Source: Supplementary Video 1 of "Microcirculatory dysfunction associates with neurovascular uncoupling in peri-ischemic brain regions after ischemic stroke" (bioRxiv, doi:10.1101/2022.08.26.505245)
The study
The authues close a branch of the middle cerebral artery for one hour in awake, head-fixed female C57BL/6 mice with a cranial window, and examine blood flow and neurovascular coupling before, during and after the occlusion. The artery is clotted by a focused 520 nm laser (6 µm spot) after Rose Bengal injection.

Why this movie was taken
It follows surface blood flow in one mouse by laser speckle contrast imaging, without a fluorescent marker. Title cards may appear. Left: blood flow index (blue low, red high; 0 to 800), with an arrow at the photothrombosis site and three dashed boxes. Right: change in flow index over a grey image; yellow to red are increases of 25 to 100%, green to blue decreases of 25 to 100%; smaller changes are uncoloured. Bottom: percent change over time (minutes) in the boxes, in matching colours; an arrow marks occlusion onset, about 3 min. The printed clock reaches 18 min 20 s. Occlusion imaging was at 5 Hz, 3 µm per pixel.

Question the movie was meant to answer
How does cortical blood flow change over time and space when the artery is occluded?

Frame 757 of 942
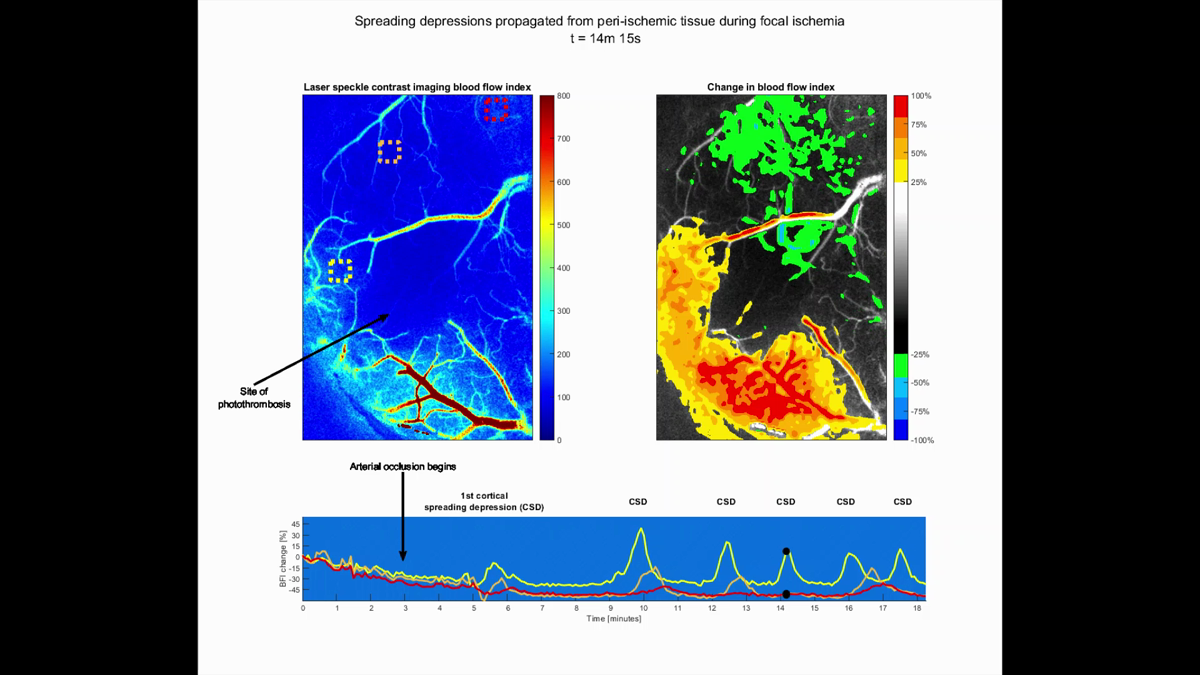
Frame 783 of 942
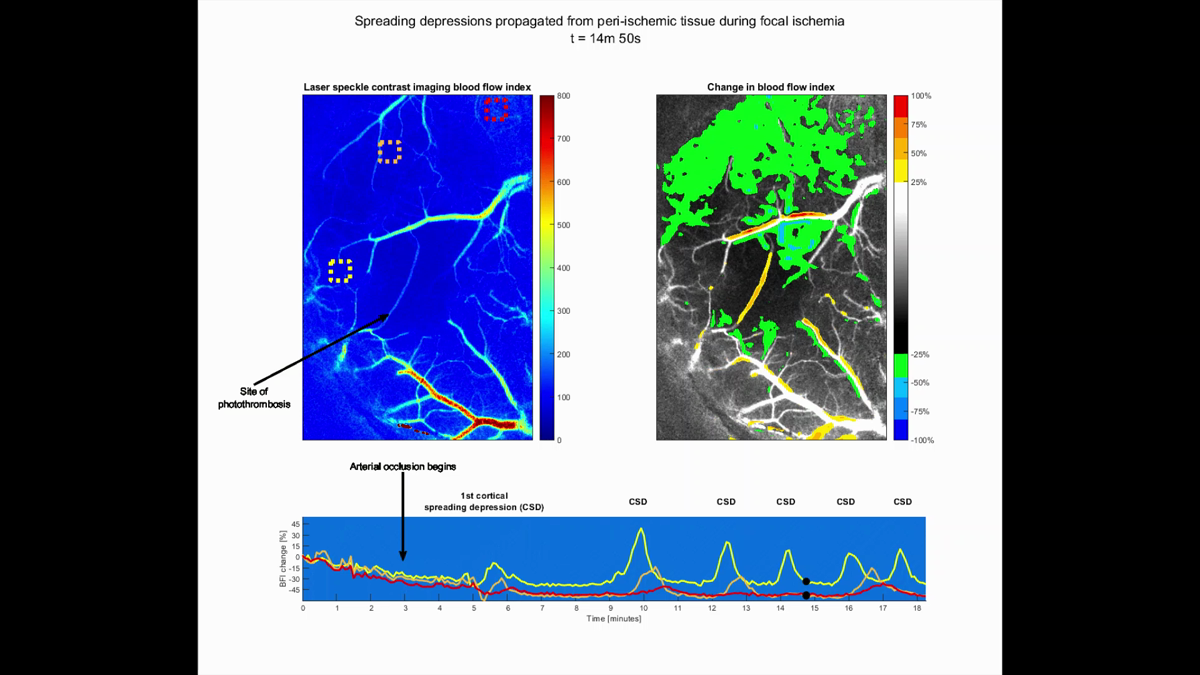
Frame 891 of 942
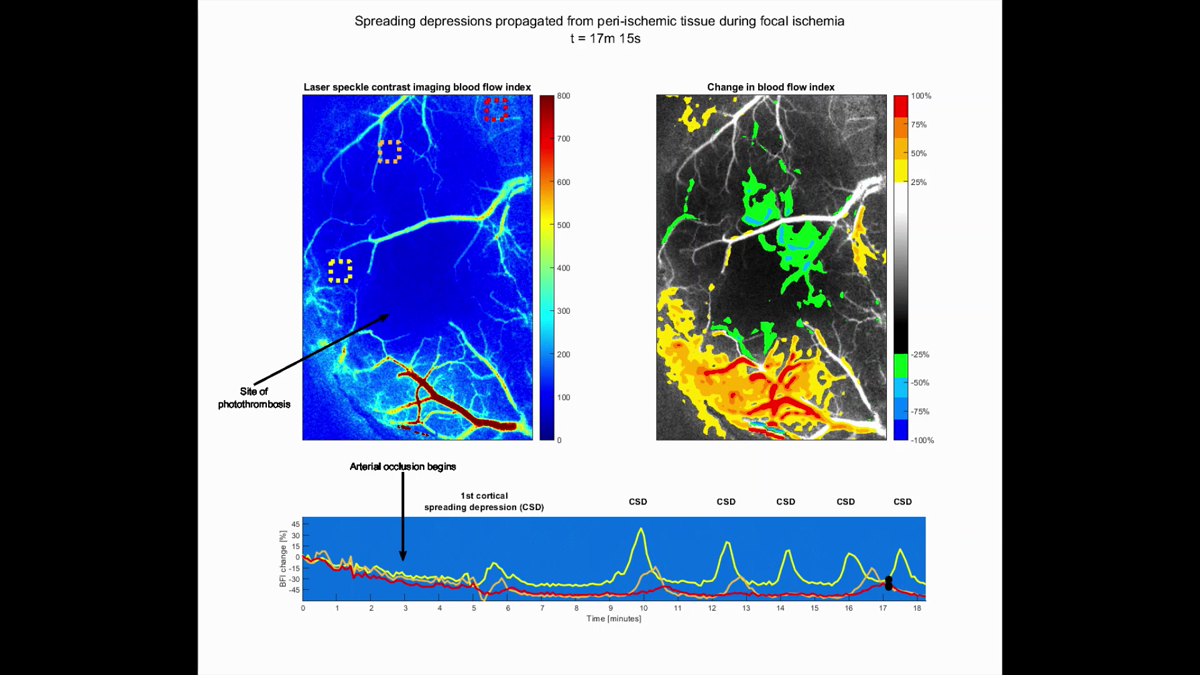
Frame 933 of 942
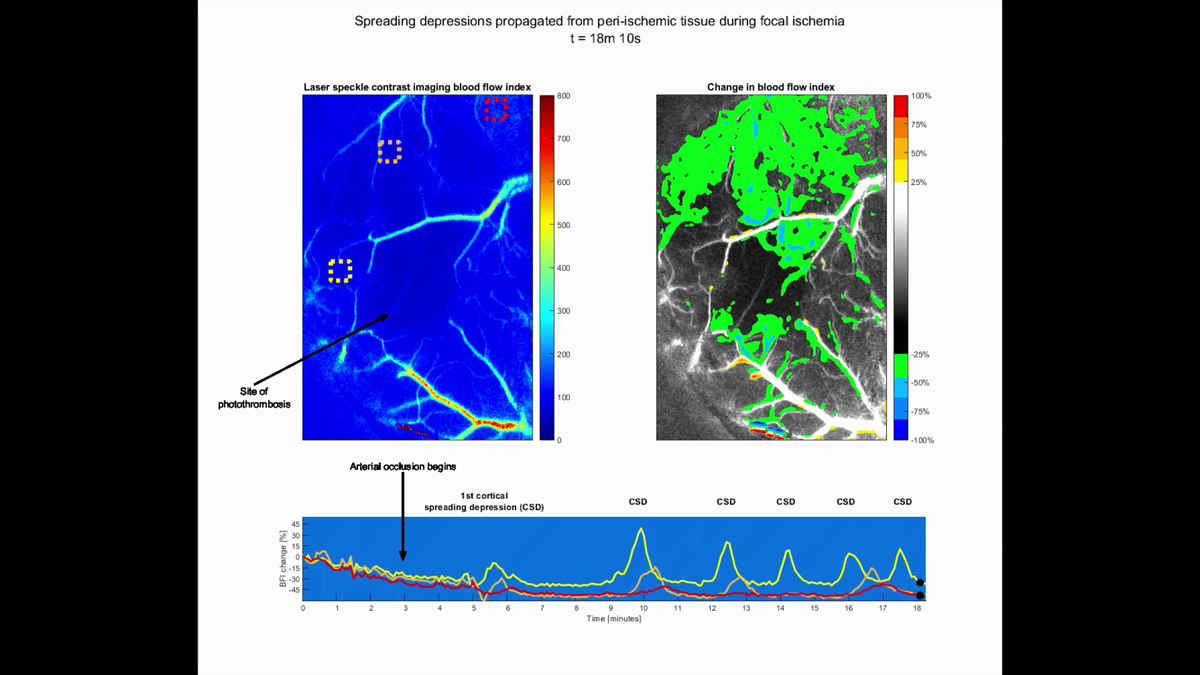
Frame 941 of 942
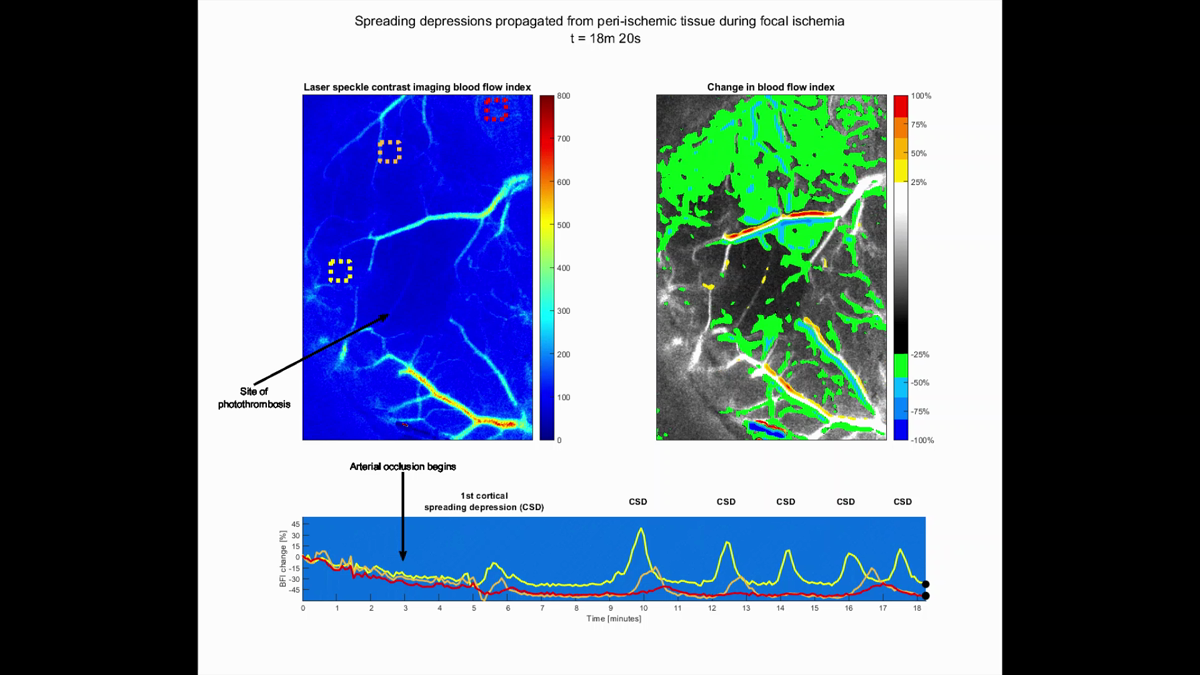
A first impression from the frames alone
The fifth wave appears to travel one way around most of the core. Seen: at 15:55 the gain lies in part of the tree and the yellow-box flank while the opposite flank does not gain and is in deficit by 16:35. The gain then passes the trunk tip (16:35), a corner beyond the trunk and the trunk root (17:10 to 17:15), and lies along the opposite flank at 17:45. Earlier waves (frames 565 to 581) spread up both flanks. Inference: one-sided block may let a wave circle a non-responsive core. The sixth wave is already in the tree at 17:10, so the circuit would meet refractory tissue; re-entry did not clearly start the sixth wave.

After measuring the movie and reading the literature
One stroke wave circled most of the core
In one mouse, one of six slow blood-flow waves after a small stroke died out on one side of the starved tissue and appeared to travel round it the other way for about 250 degrees, running down the far side where earlier waves ran up, until it merged with the next wave, which had already started.

Missing first: this is 1 of 6 waves in one mouse, seen through blood flow only. No other mouse, wider field or electrical record was available, so the cause is untested.

When a cortical artery closes, waves of depolarization sweep the surviving rim; in this movie each later wave appears as a brief rise in flow. The first reader proposed that the fifth wave went one way around most of the core. The pixels agree.

Unrolled on a ring around the core, wave 2 forms a bow: two arms leave the tree and meet at the top right. Wave 5 forms a slanted line. Its right arm fades from 65% to 4% within about 60 degrees, while the left arm passes the yellow-box flank, trunk tip, top and trunk root and descends the right flank. With fixed windows, peaks run from 970 s at 85 degrees to 1055 s at 285-295; tracking from 45 degrees gives 3.5 to 4.4 mm/min on three radii, near the 3-5 mm/min the authors report. The strongest comparison is the right flank: 3 of 3 earlier waves tested climb it, wave 5 descends it. The right panel shows the same reversal against wave 2.

Against this: across the top, peaks fall within about 5 s, too fast to resolve; steepest-rise times there are out of order, and the root trace has a shoulder. A second focus near the root therefore stays at about 15%, though the flow band shows no gap. The front may also have run partly outside the window. Beyond 300 degrees it merges with wave 6, so about 250 degrees are shown. Wave 6 was already rising at 16:50, which speaks against re-entry.

Why the right arm failed is inferred. Arms shorten from wave 2 to wave 4; the top, missed by wave 4, had rested about 230 s and conducted, while the lower right had 80 s and did not. But wave 6 passed on the left after about 70 s, so one refractory time cannot explain it. Uneven residual flow, or brief return of flow in the clotted artery, remains possible.

The paper's Fig. 2B draws one arrow up each flank; the text and supplement passages read do not mention one-way travel. Circling of the ischemic core in rodents is already stated in an opened paper, and a model gives bypass and spirals from refractoriness. What is left is one clear awake-mouse example, with its own two-armed controls.

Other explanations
1. Independent second focus near the trunk root (about 15%). For: separate coloured patches at 17:10, out-of-order steepest-rise times near 165-205 deg, shoulder in the root trace. Against: no gap in the BFI band from top to root. This is the first reader's own refutation test; it is passed by peak times, less clearly by rise times.
2. The right-flank gain is only wave 6's right arm (about 4%). For: the two merge beyond about 300 deg. Against: the upper right flank rises first, opposite to waves 1-3.
3. Part of the front ran outside the window before reaching the root (about 20%, compatible with circling). Test not possible in this field.
4. Vascular signal only, trunk branches dilating in order (about 5%). Against: large vessels were masked and the speed fits a spreading depolarization. Not tested electrically.
5. Display or splice artefact (under 3%). Against: both panels agree and show the opposite order in wave 2.
6. For the cause of the block: uneven flow supply, or the brief return of flow in the clotted artery (peaks about 668-684 s and 908 s, before waves 3 and 5). Not excluded. The paper says initiation was not associated with spontaneous reperfusion.

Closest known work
Nearest opened: PMC7393358. It states that peri-infarct depolarizations have been shown to circle around the ischemic core in rodents, citing Kumagai 2011 (not read). Same: circling of the core in a smooth brain. Differs: its own data are KCl and optogenetic waves in anesthetized mice, without a core; it saw direction changes but no re-entering waves.
Others opened: PMC3882242, a model in which refractory tissue makes waves bypass areas and release of block gives spirals; simulation only, no ischemic core. PMC5414898: states that depolarizations in injured human brain often cycle around damage; no imaged routes. PMC9012276 and PMC11816831: passages found do not describe circling in mouse stroke; the latter cites spiral waves. PMC4804239 and others were seen in search lists only.
Not available: Nakamura 2010, "Spreading depolarizations cycle around and enlarge focal ischaemic brain lesions" (PMC2892938; title). Title is the same phenomenon; content not tested.
Left as new: one awake-mouse example in which a wave train changes from two arms to one within minutes, with the earlier two-armed waves as its own control. Kumagai or Nakamura may already show this.

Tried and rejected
- Whole-field peak and half-rise maps for wave 5 mix waves 5 and 6 in the tree and left flank; not used.
- Seed centroids: all in the tree region, spread too large to claim a shifted origin.
- One refractory threshold: rejected; 70-80 s both passes (left) and fails (right).
- Re-entry starting wave 6: rejected on timing.
- Steepest-rise time as the sole arrival measure: noisy across the top; peaks used, and the disagreement is reported.
- Not run: shuffled-tracker null, other mice, electrodes or calcium imaging, wider field.

